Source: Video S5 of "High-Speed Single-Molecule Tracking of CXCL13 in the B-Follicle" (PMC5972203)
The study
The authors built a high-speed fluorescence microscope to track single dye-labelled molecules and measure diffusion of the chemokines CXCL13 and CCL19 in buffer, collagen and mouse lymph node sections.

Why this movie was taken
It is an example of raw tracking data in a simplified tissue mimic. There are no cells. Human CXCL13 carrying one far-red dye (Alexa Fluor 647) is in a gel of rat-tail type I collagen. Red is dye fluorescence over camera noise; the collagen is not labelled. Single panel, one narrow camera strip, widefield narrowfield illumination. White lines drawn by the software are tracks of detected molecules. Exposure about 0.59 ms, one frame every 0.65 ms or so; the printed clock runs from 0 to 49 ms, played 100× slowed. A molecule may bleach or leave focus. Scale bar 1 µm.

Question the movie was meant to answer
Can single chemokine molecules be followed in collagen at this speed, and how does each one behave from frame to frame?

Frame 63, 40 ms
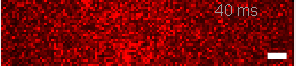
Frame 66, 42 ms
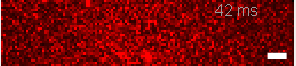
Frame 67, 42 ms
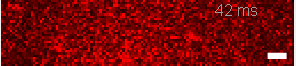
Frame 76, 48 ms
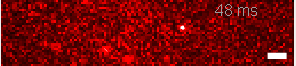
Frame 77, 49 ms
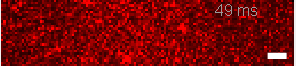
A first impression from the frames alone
One emitter goes dark as another of similar brightness lights up 0.8 µm away: possible release, hop and rebinding. Seen: a compact spot holds still from about 42 to 45 ms and is gone in the 46 ms frame. A similar spot is held about 0.8 µm away from about 47 to 49 ms and folds its track tightly at 48 ms. Known: a free protein of about 10 kDa can cover this distance in one to a few frames. Inference: one CXCL13 molecule may alternate between sticking and free diffusion, which would slow its spread without stopping it. Per the notes, weak signal at the second site was already rising as the first went dark. No track joins the sites, so two molecules remain possible.

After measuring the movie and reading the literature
Spot swap looks real; same molecule not shown
Once in this movie, one stuck fluorescent chemokine in a collagen gel goes dark and a similarly bright one appears three quarters of a micrometre away in the next frame, but a single event cannot tell a molecule that let go and stuck again from one dye dying as another molecule arrived.

The test that would decide this could not be run. One movie of CXCL13 in collagen holds one clean event, and a corrected injection shows that a single true hop would reach p < 0.05 in only 7% of runs. The claim here is therefore narrow: the swap is real, and its cause is open.

Seen. Spot A is lit in frames 67-71 and is at zero from frame 72. Spot B, 0.75 µm away, shows no light for 71 frames, is a little over half-lit in frame 72 and fully lit in frames 73-77. Two steady spots hold position and no frames repeat. Brightness is similar within the limits of a clipped video. No frame has both lit, so the first reader's own refutation is not met, but no track or intermediate position links the sites. A second, looser pair occurs earlier: the first tracked spot is lost after frame 26 and a spot 1.36 µm away starts at frame 28.

Against needing a hop. The automatic test finds 1 pair against 0.32 by chance (p = 0.29). A curated list gives p = 0.11 for immediate swaps. At the paper's 6.2 µm²/s the move is effectively impossible within a frame. CXCL13 dyes bleach after a few milliseconds, AF647 blinks, and molecules adhere to the coverslip. These ordinary events suffice, so I give two molecules about 80%.

For a hop. The curated test gives p = 0.016 if one dark frame is allowed, but list and window were chosen after looking. A more sensitive detector gives 0.058-0.148, while counting A-to-B twice. At the theoretical free value of 149 µm²/s the lateral move has a chance of 0.07-0.24, though the molecule must also return to focus. In buffer many molecules outrun the tracker; that fast flights are missed in collagen too is my inference. I give a hop about 17%.

Other movies. None of 4 shows an excess. The three sparse ones gave 0 pairs but expected at most 0.26. The crowded BSA movie matched chance, 25 against 24.9, on an imperfect grid.

Literature. The source reports stuck and mobile fractions but, in what I read, not their exchange by single molecules (figures). Hopping by release and rebinding is established for PTEN and C2 domains, and site-to-site movement for FGF2. A proven hop here would be a new case of a known behaviour. The PTEN-style test on the authors' 1,000-frame recordings would settle it.

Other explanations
1. One molecule released, flew and stuck again (about 17%). For: A dark and B half-lit in the same frame. At the theoretical free value of 149 µm²/s the chance of a 0.75 µm lateral move is 0.07 in 0.35 ms and 0.24 in 0.65 ms. Against: needs about 20 times the measured mobile coefficient plus immediate return to focus; no track or intermediate position joins the sites; the pair count does not require it. The tracker loses the fastest molecules in buffer (Video S1 legend), so fast flight in collagen may be under-counted (inference).
2. A chain of hops in one sticky patch (part of the same 17%). For: p = 0.016 with one dark frame, 0.037 with two. Against: post hoc list; p = 0.11 for the strict window; the automatic detectors do not reach 0.05.
3. B as a resident blinker (inside the two-molecule account): needs a dark state longer than the 71 frames before. Not excluded.
4. Drift, splice or noise (<2%): steady spots hold; B seen in 5-6 consecutive frames.
5. Sliding from A to B along a fibre (<2%): no intermediate position seen.

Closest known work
Nearest in method and idea: PMC4161299 (passages opened), PTEN hopping. It asks whether spots appear near a vanished spot more often than the average association rate. Same test needed here; membrane protein in cells, not a chemokine in gel.
PMC5972203 (source, opened): same molecule and gel; population fractions only.
PMC4671060 (passages opened): C2 domains leave a bilayer, travel through bulk and re-adsorb; shown statistically on a lipid surface.
PMC3398970 (passages opened): gold-labelled FGF2 moves between heparan sulfate sites over µm; other protein and matrix, much slower.
PMC7376062 (passages opened): CXCL13-AF647 in human tonsil sections, mostly immobile (median 0.19 µm²/s), faster after heparinase; no hop in the passages read.
PMC4821244 (title and opening only): FGFs in pericellular matrix.
Left as new if proven: a sub-millisecond hop of a chemokine in collagen. It is not proven.

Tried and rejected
Drift, repeated frames, overlay artefact: rejected.
Earlier light at B: none detected.
A and A2 as one fixed blinking site: positions differ by about 0.27 µm, beyond fit error and drift.
A check segmentation used a wrong pixel grid and was discarded; a check replaced it. A check merges sites closer than 2.6 px and missed A2 as a separate site; a check reran it with 1.9 px.
Power: my first injection (97% for one hop) was wrong because a real pair stayed in the background. Corrected, one injected hop is detected in 7% of runs, two in 82-100%, three in 98-100%. A single hop is therefore untestable in this clip.
Not possible here: the test over the authors' 1,000-frame recordings, raw counts, or a lower labelled density.

